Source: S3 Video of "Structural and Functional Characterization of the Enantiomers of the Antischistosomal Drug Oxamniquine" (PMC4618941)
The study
Oxamniquine was given to patients as a mixture of two mirror-image forms (R and S). The authors separate them, examine each bound to its target, a parasite sulfotransferase, and test each on worms in culture.

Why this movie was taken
It is one of four videos of adult male Schistosoma mansoni (untreated diluent control, racemic drug, each enantiomer). According to its caption these worms received 4 μg (presumably per mL) of the S-enantiomer; the fraction number in the caption disagrees with the main text, so which enantiomer was used is not fully certain. In the assay, worms taken from mice were exposed for 30 min, washed, kept in drug-free medium at 37°C and observed daily under a stereomicroscope; low-dose cultures were followed for 3 weeks. The day of filming is not stated. Single panel, no fluorescent marker; the worms are the pale elongated bodies in the round field. No clock or scale bar; frame interval not given.

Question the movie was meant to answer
How do the treated worms look and move, if at all?

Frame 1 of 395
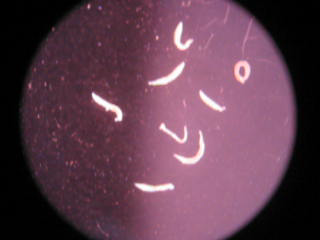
These are adult male schistosomes, flatworms that live in mesenteric veins. A syncytial tegument covers circular, longitudinal and dorsoventral muscle, which a simple brain and nerve cords drive. Healthy males bend, lengthen and shorten, grip with an oral and a ventral sucker, and fold their flanks into a canal that holds the female.

Oxamniquine is a prodrug. From other work, the worm's own sulfotransferase transfers sulfate from PAPS to the drug's hydroxymethyl group, and the activated drug binds DNA and other macromolecules, probably by alkylation (PMC9323829). Brief exposure can therefore commit a worm to a death that takes one to two weeks in culture, so movement long after washout reports whether enough drug was activated. Comparing enantiomers asks how well each form works.

Eight separate bodies lie here, none coupled. Most are short, dense and gently bowed; one is closed into a ring, one hooked, and one much thinner and sharply bent, with a knobbed end. The left-hand worm carries a small mid-body bump that could be a sucker, damaged surface or a particle lying against it. The bodies remain intact in outline, but fixed contraction and a momentary bend look alike in a still, so viability must be judged from whether these postures change.

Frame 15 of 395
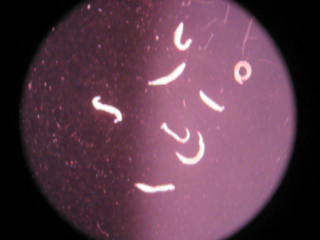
The worms are alive. Several still drive local muscle contractions, so those fixed-looking postures were at least partly momentary. The thin worm winds its slender end into a tight loop and then relaxes it to an open hook, while its knobbed end barely shifts. Probably longitudinal fibres on one side shorten and then let go. The left-hand worm, straight at its far end before, now bends that end into a crook. The lowest worm briefly draws out its tapered tip and retracts it, as circular muscle squeezing and longitudinal muscle recovering would do, and the ringed worm shifts its free tip.

The left-hand worm's mid-body bump disappears as the body shifts over that spot. Fixed surface damage would not vanish, so the bump is either a mobile fold or sucker, or something on the dish that the worm now covers.

The movements stay at body ends: no worm travels, and the remaining thick-bodied worms hardly change. Staying in place is not itself a sign of drug injury, because the untreated worms in the companion video also bend without crossing the dish, and unpaired males in culture normally hold on to the plate (PMC4055629). With the filming day unknown, motility now does not rule out later death.

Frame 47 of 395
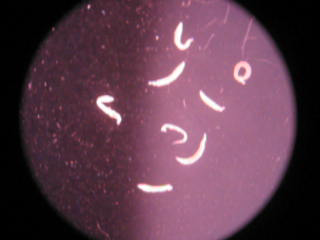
The thin worm reverses its bend, so muscle on both of its flanks still works and can be driven in turn. Its slender end curls in, emerges on the other side of the body, extends and then hooks back beneath it, while the knobbed end, nearly still before, now flexes too. Body twisting could contribute to this reversal.

The left-hand worm behaves differently: its crook deepens steadily into a hairpin without relaxing, probably because longitudinal fibres along the inner side keep shortening. The lowest worm straightens and shortens, then bows and lengthens slightly, which suggests longitudinal contraction on both sides followed by partial release. The crescent-shaped worm also opens its upper end outward, adding another thick-bodied worm to those moving.

The other worms make only small tip movements or hold their posture, and none travels. Neuromuscular function therefore persists but varies among worms. Whether that reflects uneven drug injury or ordinary variation cannot be told without the control.

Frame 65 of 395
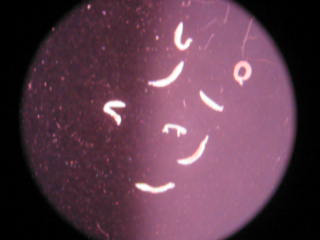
The left-hand worm can release its hairpin and make it again, so its long-held bend was not a fixed contracture. Its body opens to a broad C, then folds more tightly than before, probably as longitudinal muscle on the inner flank relaxes and shortens again. Its lower tip stays almost in place throughout, perhaps held by a sucker, although simple contact with the dish could do the same. As the worm opens, the mid-body bump reappears on its inner side, at the same place on the dish as at the start although a different stretch of body now lies beside it. That favours a particle that the worm covers and uncovers over a sucker or tegument fold.

The thin worm straightens its middle, then snaps into an arch within one frame (56) and coils its slender end into a tight loop, shortening overall. The abruptness suggests that longitudinal fibres along much of one flank contract together. The lowest worm lengthens gradually while bowing, and the crescent-shaped worm straightens somewhat as its upper end narrows, consistent with circular muscle squeezing. The other four barely move. Repeated contraction and release argues against rigid paralysis in the active worms, yet none travels.

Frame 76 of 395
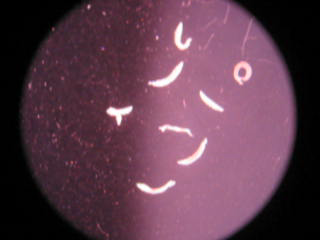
The left-hand worm folds its body onto itself until the two limbs overlap, so the hairpin becomes a T. The upper limb swings down and reaches outward while the lower limb turns upright beneath it. Continued shortening of longitudinal muscle along the inner flank, probably with some body twist, would do this. Its lower tip again stays put, which strengthens the case for a holdfast, although a sucker is still not resolved and passive contact remains possible.

The thin worm curls its slender end under its arched middle, then swings it outward quickly and straightens most of its body, keeping short hooks at both ends. It finishes clearly longer, so longitudinal muscle has let go, probably helped by circular squeezing. The knobbed end shifts only slightly.

The lowest worm bows more deeply and the crescent-shaped worm draws in its upper tip a little. The other worms make at most slight tip adjustments. Coordinated bending and release persist in a few worms, but still produce no travel.

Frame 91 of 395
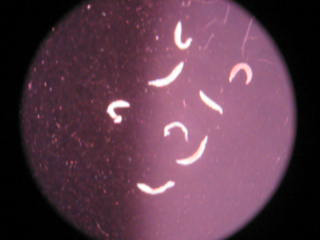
The ringed worm now opens its closed loop into a horseshoe, so the tightest posture in the dish was not a rigid contracture. Its ends part gradually, probably because longitudinal muscle along the inner curve relaxes, perhaps with outer fibres pulling against it. It joins the active group, though it remains strongly curved.

The left-hand worm briefly holds its T, then unfolds to a C as its upper limb lifts off the lower one. Its lower tip again stays nearly in place and now looks knobbed, which fits a holdfast or a twisted tip, but no sucker is resolved.

The thin worm hooks its slender end under, swings it outward, then pulls it down quickly into a shorter arch. Repeated strokes suggest that nerve-driven alternation of contraction and release persists, although the muscle's own activity could contribute.

The other worms change little beyond slight tip extension or bending, and none travels. Motility still does not exclude delayed killing.

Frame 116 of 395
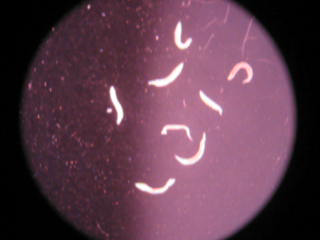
The left-hand worm unfolds from its C to almost straight, so even its deepest fold was reversible. Its upper limb swings outward first and its hooked lower tip straightens last, probably as inner-flank longitudinal muscle relaxes and the opposite flank pulls. The lower tip still pivots near the same spot, so a holdfast or passive contact remains possible. As the body moves away, a small round body stays behind, clear of the flank and at the place where the mid-body bump had appeared. The bump was therefore almost certainly a separate particle that the worm had been covering, although shed material cannot be excluded.

The thin worm extends nearly straight, quickly curls its slender end under, then reopens more slowly. The crescent-shaped worm bows more deeply while its upper end thins, as circular squeezing would produce, and the ringed worm extends one arm while hooking the other tip inward. The lowest worm bows slightly; the other three barely change. None travels.

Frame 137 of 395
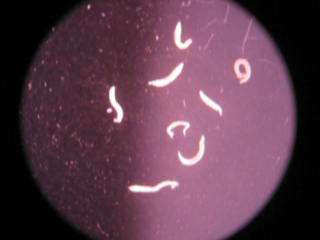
The lowest worm makes its first fast fold and then its largest stretch. From a shallow bow, one end lifts slightly and the body snaps into a V within a single frame (124), with that end curled inward, so longitudinal muscle along the inner flank probably fires almost together. It reopens over the next several frames and overshoots, ending straight and roughly a quarter longer than before the fold, then settles into a shallow S. Circular muscle squeezing against relaxing longitudinal muscle probably drives that extension. The curled end comes out forked, possibly the oral and ventral suckers, though the resolution cannot confirm this. Both ends move outward, so this is stretching rather than travel.

The ringed worm gradually draws one arm inward and closes its loop again, showing that its tight posture can be remade as well as released. The thin worm extends until its slender end lies beside the crescent-shaped worm's tip, then jerks into an arch in the same frame as the lowest worm folds. The two lie well apart and neither the dish nor the other worms jump, so coincidence is the simplest reading. It re-extends, then contracts again into a short arch near frame 136. The crescent's tip kinks while the two ends are close, but a touch response cannot be separated from coincidence.

The left-hand worm hooks its lower tip while the small body beside it stays put, supporting a loose particle. The other three barely change.

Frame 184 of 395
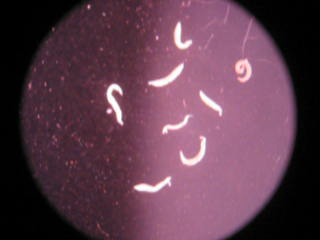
The lowest worm reverses its stretch: both ends draw inward and the body folds into a shallow V, quickly at first and then with little change. Longitudinal muscle probably shortens against relaxing circular muscle. Its forked end stays forked as it changes angle, which strengthens the case for a head bearing oral and ventral suckers. A similar fork appears at the thin worm's knobbed end, so its slender, most mobile end is probably the tail.

That slender end curls under, swings outward, rises into a sharp upright kink, then relaxes into a wavy shape. The left-hand worm slowly rolls its upper end into a hook while its lower tip straightens, again suggesting separate regional control. The ringed worm winds tighter into a spiral.

The crescent-shaped worm hooks its upper tip without visible contact from its neighbour, so its earlier kink need not have been a touch response. The remaining three barely change, and none travels: muscle still works, but mainly to reshape worms in place.

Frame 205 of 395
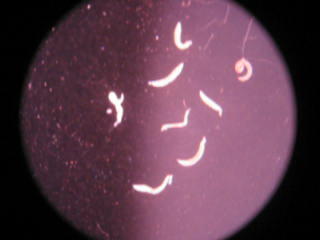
The left-hand worm folds again, this time from the opposite end to its tip bend. Its upper hook tightens until that end crosses the body and turns upward, probably by inner-flank longitudinal contraction with some twist, while its lower tip narrows and swings sideways. That swing argues against a firm holdfast at this tip now.

The crescent-shaped worm does the reverse: its upper hook straightens and its lower end opens outward, gradually, as flank muscle relaxes. The lowest worm bows deeper and lifts its forked end. The two prongs splay, then come almost parallel, so they move relative to each other. This supports the sucker reading, since the ventral sucker of this species sits on a short stalk.

The thin worm extends its slender end, hooks it briefly, then holds it upright from a sharp bend while its front straightens. The ringed worm winds so far that one thin tip crosses its own bend and pokes out beyond it, then draws back as the coil loosens; a thinning tip fits circular squeezing within an otherwise contracted body. The other three barely change and none travels, so activity remains uneven across the group.

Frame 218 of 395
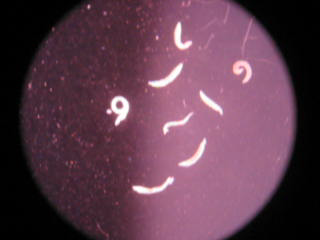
The left-hand worm eases its tight fold into an open ring. Its crossed upper end slips back against the body as the loop widens, mostly in one quick phase, and then the posture holds. Inner-flank longitudinal muscle probably lets go partially and curvature spreads along more of the body. Its narrow lower tip also shortens and thickens, as longitudinal shortening there would produce, so the two ends again act differently.

The thin worm moves its bend from tail to head: the upright tail drops first, then the forked head end hooks downward and stays there. This order fits coordinated regional control, although separate local contractions could give the same sequence.

In the lowest worm, the prongs draw together into a short knob while the V flattens. The presumed ventral sucker may have retracted, or the head may simply have rolled. The crescent-shaped worm straightens gradually and the ringed worm unwinds its outer arm. The other three barely change, and none travels.

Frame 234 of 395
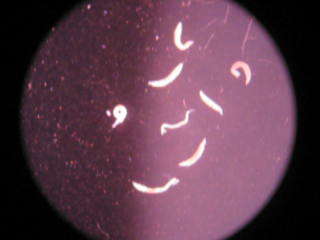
The lowest worm snaps again, more tightly than at frame 124. Its forked end curls inward first, and one frame later the rear swings in, so within two frames the two ends come to about 40% of their former distance. It then opens more slowly, over about nine frames, through a U to nearly its starting shape. Longitudinal muscle along the inner flank probably fires almost together, with the head half slightly ahead, and the slower return would fit relaxation plus circular muscle and tissue pressure re-extending the body. No neighbour touches it, so the trigger could be internal. Its prongs splay again during re-extension and then merge into a knob, so their earlier disappearance was reversible, by sucker movement or head rolling.

The left-hand worm instead tightens gradually, closing its ring almost to a pinhole while its free tip thins and lengthens. Sustained inner-flank shortening and local circular squeezing would do this. The sliding ring nudges the small body beside it to a new resting place, so that body is loose. The thin worm slowly raises its tail while its forked head stays hooked, and the ringed worm keeps uncoiling. The other four barely change, and none travels. Fast whole-body contraction is therefore a repeated ability of this worm, not a single event.

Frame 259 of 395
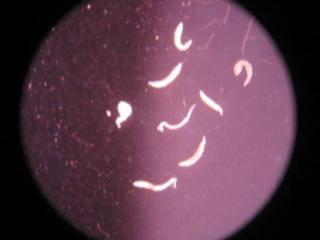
The lowest worm repeats its fast fold, less deeply this time. It first straightens, then jerks into a V within one frame (249) with its forked end raised, and re-opens more slowly into a shallow S. This third fold, again with no neighbour touching it, makes an internal trigger more likely, probably a burst of nerve or muscle activity that shortens longitudinal fibres on one flank. One prong becomes long and thin and hangs from the head end, which fits a stalked ventral sucker pushed out, although a bent front tip would look similar.

The left-hand worm squeezes its ring until the central gap is lost, then the coil lengthens into a compact mass while its free tip kinks. Inner-flank muscle probably keeps shortening while the tip remains separately controlled.

The thin worm bends its tail sharply, drops it quickly, then raises it in a smooth arc as its front arches behind the hooked head. The ringed worm draws its inner arm toward its bend. The other four change little, and none travels.

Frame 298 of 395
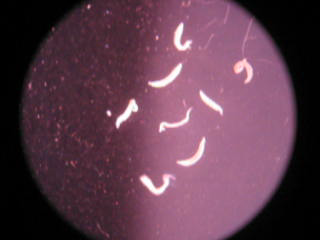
The lowest worm folds a fourth time, again abruptly and with no neighbour touching it. It shortens only slightly at first, with one prong hanging from its head end, then snaps into a V as the head rises and the prong swings outward. The folds have come at uneven spacings, about 97, 28 and 49 frames apart, so they look like occasional bursts of longitudinal contraction on one flank rather than a steady rhythm. Repetition strengthens the case for an internal trigger, although the trigger itself is not visible.

The left-hand worm unpacks its coil in stages: a gap briefly reopens, the mass narrows, and the lower part of the body straightens while the upper end stays doubled back on itself. Even its tightest coil was therefore partly reversible, with release running from the lower part toward the upper end.

The thin worm keeps its forked head bent down while its tail alternately rises and extends outward, showing that tail muscle can work against a steadier front. The ringed worm curls its inner arm tighter until a thin tip again crosses the bend and just protrudes. The topmost hooked worm, nearly still before, now shifts its hooked end, which looks forked, possibly suckers. The crescent lengthens its lower tip slightly; the other two hold still, and none travels.

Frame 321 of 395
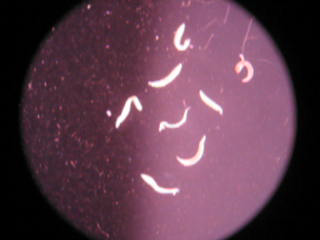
The lowest worm completes another fold-and-recover cycle: one frame after the snap its V has closed to a narrow U, which then opens over nearly twenty frames until the body is nearly straight. Again, flank contraction is brief, while recovery probably needs both muscle relaxation and circular squeezing against tissue pressure. The prong hangs long and thin during reopening, then shortens to a nub, consistent with a stalked sucker retracting, although head rolling remains possible.

The left-hand worm shows the reverse timing. Its upper coil loosens slowly, then springs open into an inverted V while the rest of its body stays in place, so inner-flank muscle probably releases locally near that end.

The thin worm's tail twice reaches outward and kinks back upright, while its head fork smooths over and reappears. The ringed worm pushes its crossed tip further out past its bend. The topmost worm holds a small knob away from its hooked end, apparently on a thin neck, which would fit a stalked ventral sucker in a worm that otherwise hardly moves. The crescent bows deeper; the other two hold still. None travels.

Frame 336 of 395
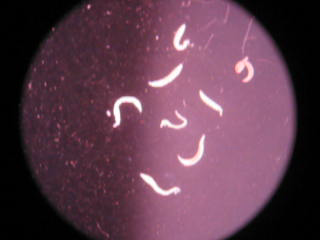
The left-hand worm spreads its sharp bend along the body and lengthens. Its inverted V opens gradually into a broad arch as the upper limb stretches and tapers, so longitudinal muscle probably relaxes near the bend while circular squeezing pushes that end out. Its lower tip narrows to a small knob but hardly moves, again compatible with a holdfast or simple contact. The arch bulges toward the loose particle, which stays put.

The thin worm holds its extended tail for most of the interval, then abruptly doubles it back into a hook and tightens it a little. The head moves much less, so longitudinal muscle on one flank of the tail probably contracts locally after a quiet spell.

The lowest worm does not snap this time. It slowly lifts its head end into a shallow S, showing that it can also make graded bends. The ringed worm partly draws in its protruding tip, and the topmost worm slightly tightens its hook. The others barely change, and none travels.

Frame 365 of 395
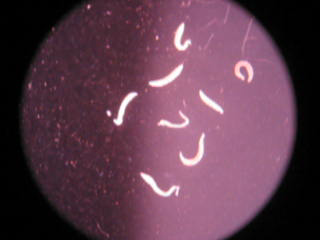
The left-hand worm opens its arch and ends short, thick and almost straight. Its upper limb swings outward and pauses at a right angle, then rises quickly as the body thickens, probably because longitudinal muscle releases the bend and then shortens both flanks. The lower end thins during the pause, then flares into a small hammer shape. That could be the head with its suckers, which would fit its repeated anchoring, but rolling of a bent tip could look the same.

The thin worm flings its tail out nearly straight, holds it, then hooks it back. Its head bends down as the tail extends and straightens as the tail hooks, suggesting linked control of the two ends.

The lowest worm lets its prong hang long, then bows into a shallow V without snapping. The ringed worm gradually withdraws its crossed tip, leaving an open horseshoe. The topmost worm pushes its small knob outward on a thin neck and then draws it back against the body, so the knob belongs to the worm and is moved by its muscle. The crescent curls its lower tip slightly, and the short oblique worm nearby smooths its crooked tip. The remaining worm barely changes, and none travels.

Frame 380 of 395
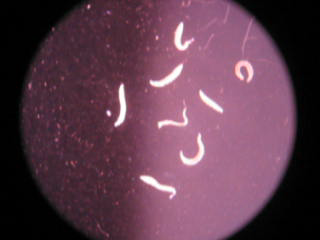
The left-hand worm releases the bends at both ends, reaching a nearly upright, slightly longer posture. Its upper limb swings up quickly and then holds, while the hammer-shaped lower end smooths into a narrow tip that stays nearly in place. Longitudinal muscle probably relaxes on the inner side of each bend. The hammer's loss makes a rolled or bent tip at least as likely as a head with suckers.

The thin worm opens its tail hook early and holds the tail upright. Late in the interval, its arched front straightens abruptly and the tail gains a small kink, again fitting linked control of the two ends. The faint thread above the tail was there before the tail reached it, so it need not be tail tissue.

The lowest worm loses its fork, then flattens its bow and shortens. Its rear swells beside a mid-body narrowing, perhaps local circular squeezing or twist. The topmost worm pushes out a thin tip, and the crescent bends its upper tip inward. The bowed worm just below the topmost one, almost motionless until now, turns up its lower tip, so even this quiet worm can still contract locally. The short oblique worm and the ringed worm change little, and none travels.

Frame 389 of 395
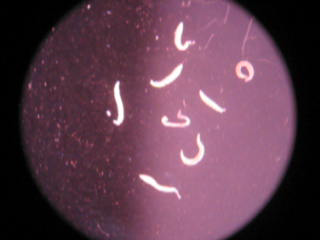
The thin worm contracts both ends at once, in the fastest change of this interval. Its front first straightens gradually while the tail stays upright, then within one frame the head curls up and back and the tail folds over the body. Longitudinal muscle on the same flank probably fires at both ends together, so the earlier pattern of one end bending as the other straightens is not a fixed rule. The faint thread stays behind as the tail drops away, which supports its being separate from the worm.

The left-hand worm slowly hooks its lower tip toward the loose particle while its upper half leans the other way, making a shallow S that needs opposed regional bending. The lowest worm unhooks its head end into a single thin, outstretched tip, and its mid-body narrowing smooths out, so that was reversible. The ringed worm closes its horseshoe again, the short oblique worm pushes out a small tip, and the bowed worm above it deepens the upward hook of its lower tip. The others barely change, and none travels.

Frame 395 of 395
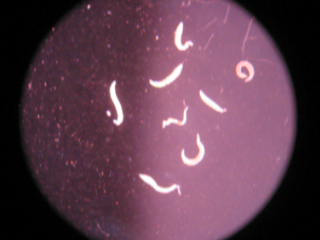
The thin worm completes its fold and then reverses it at both ends, so the tight posture was a brief contraction. Its tail first presses flat along the body, then unrolls until it stands upright. Meanwhile its upcurled head drops, passes straight and hooks downward, and the fork reappears. Longitudinal muscle on the folded flank probably relaxes while opposing fibres pull the head past neutral. The fork's return fits a head with suckers rolling back into view.

The lowest worm bows gradually into a deeper sag, its thin tip kinking sharply at the raised end, while the left-hand worm leans its upper half further and keeps its lower hook. The ringed worm parts its ends slightly; the others barely change.

Across the movie, these worms keep intact outlines and reversible muscle control, very unevenly, and none travels. The untreated worms in the companion video also bend in place without travelling, so that alone does not mark injury; what stands out here is the mixture of near-still worms with two that jerk. They were not rigidly paralysed when filmed, but with the day unknown, this cannot establish whether this enantiomer kills.

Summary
Adult male schistosomes move by neurally controlled circular, longitudinal and dorsoventral muscle acting on a soft body. Oxamniquine, activated by the parasite's sulfotransferase, binds DNA and other macromolecules and kills over about one to two weeks in culture (PMC9323829, PMC7454593). Only frame numbers are available for timing.

Eight uncoupled worms begin bowed, hooked, ringed or nearly straight (frame 1). The thin worm loops its slender end by frame 15, reverses its bend by 47 and keeps bending and jerking to frame 395. The left-hand worm folds into a T (76), straightens (116), forms a ring (218), coils compactly (259), partly uncoils with its upper end still doubled back (298) and ends in a shallow S (395). The lowest worm snaps into a fold four times (124, 221, 249, 298), each within one or two frames, and recovers more slowly; after the first it stretches to about a quarter beyond its earlier length. The ringed worm opens to a horseshoe (91), recloses (137), spirals until a tip crosses its own bend (about 190 and again 270–340) and ends loosely curled. The crescent bends moderately; the other three mainly adjust their tips. Longitudinal contraction probably makes the bends, with relaxation and circular squeezing restoring length. No worm crawls across the dish.

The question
The movie answers partly. It clearly shows that these worms were alive and unevenly motile when filmed. Their outlines remain intact at this resolution, although fine tegument damage would not be visible. About four worms bend strongly, one moderately and three little. Frames 1, 91 and 184 show the ringed worm opening and rewinding; 218, 321 and 395 show the left-hand worm leaving its ring and re-extending. These changes rule out rigid paralysis in the active worms.

The companion videos put this in context. After 15 frames, worm outlines here overlap their earlier position by about 70% on average, close to the untreated worms (about 60%) and unlike the racemic (about 92%) and other-enantiomer worms (about 89%), which hardly move. As a group, these worms are therefore nearly as motile as the control, although three are almost still. The untreated worms do not cross the dish either. Frame intervals and filming days are not stated and may differ between videos, so this is a comparison of what was filmed, not a measured potency. It does not show whether the drug later killed these worms, and the enantiomer's identity is not fully certain.

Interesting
Activity differs greatly among worms in one dish. Drug activation or injury may vary, but so may age, health or momentary rest; one control worm is also nearly still. The difference is clear; its cause is unknown. Individual worms could be tracked daily beside controls, then assayed for drug adducts and sulfotransferase activity.

Only the lowest and thin worms jerk so abruptly that more than half their body area changes place within one frame; no worm in the control or the other two videos does, where the largest such change is about a third. The lowest worm's folds come at irregular spacings, without contact from another worm. Internally generated neuromuscular bursts are plausible, with moderate confidence. Drug-induced hyperexcitability is possible but remains a guess from two worms, and a longer interval between frames here would exaggerate the contrast. High-speed filming of treated and control worms at one frame rate, with cholinergic signalling (inhibitory in schistosomes, PMC4055736) and serotonergic signalling (excitatory, PMC3894222) perturbed, would test this.

The worms reshape without crawling, and some ends stay nearly in place for long intervals. Because untreated worms do the same, and unpaired males in culture normally stay attached by the ventral sucker (PMC4055629), ordinary anchoring is at least as likely as poor grip or lost coordination. The absence of travel is clear; whether suckers hold these ends is not resolved. Close-up imaging of suckers in treated and control worms, with attachment scored daily, would separate these possibilities.

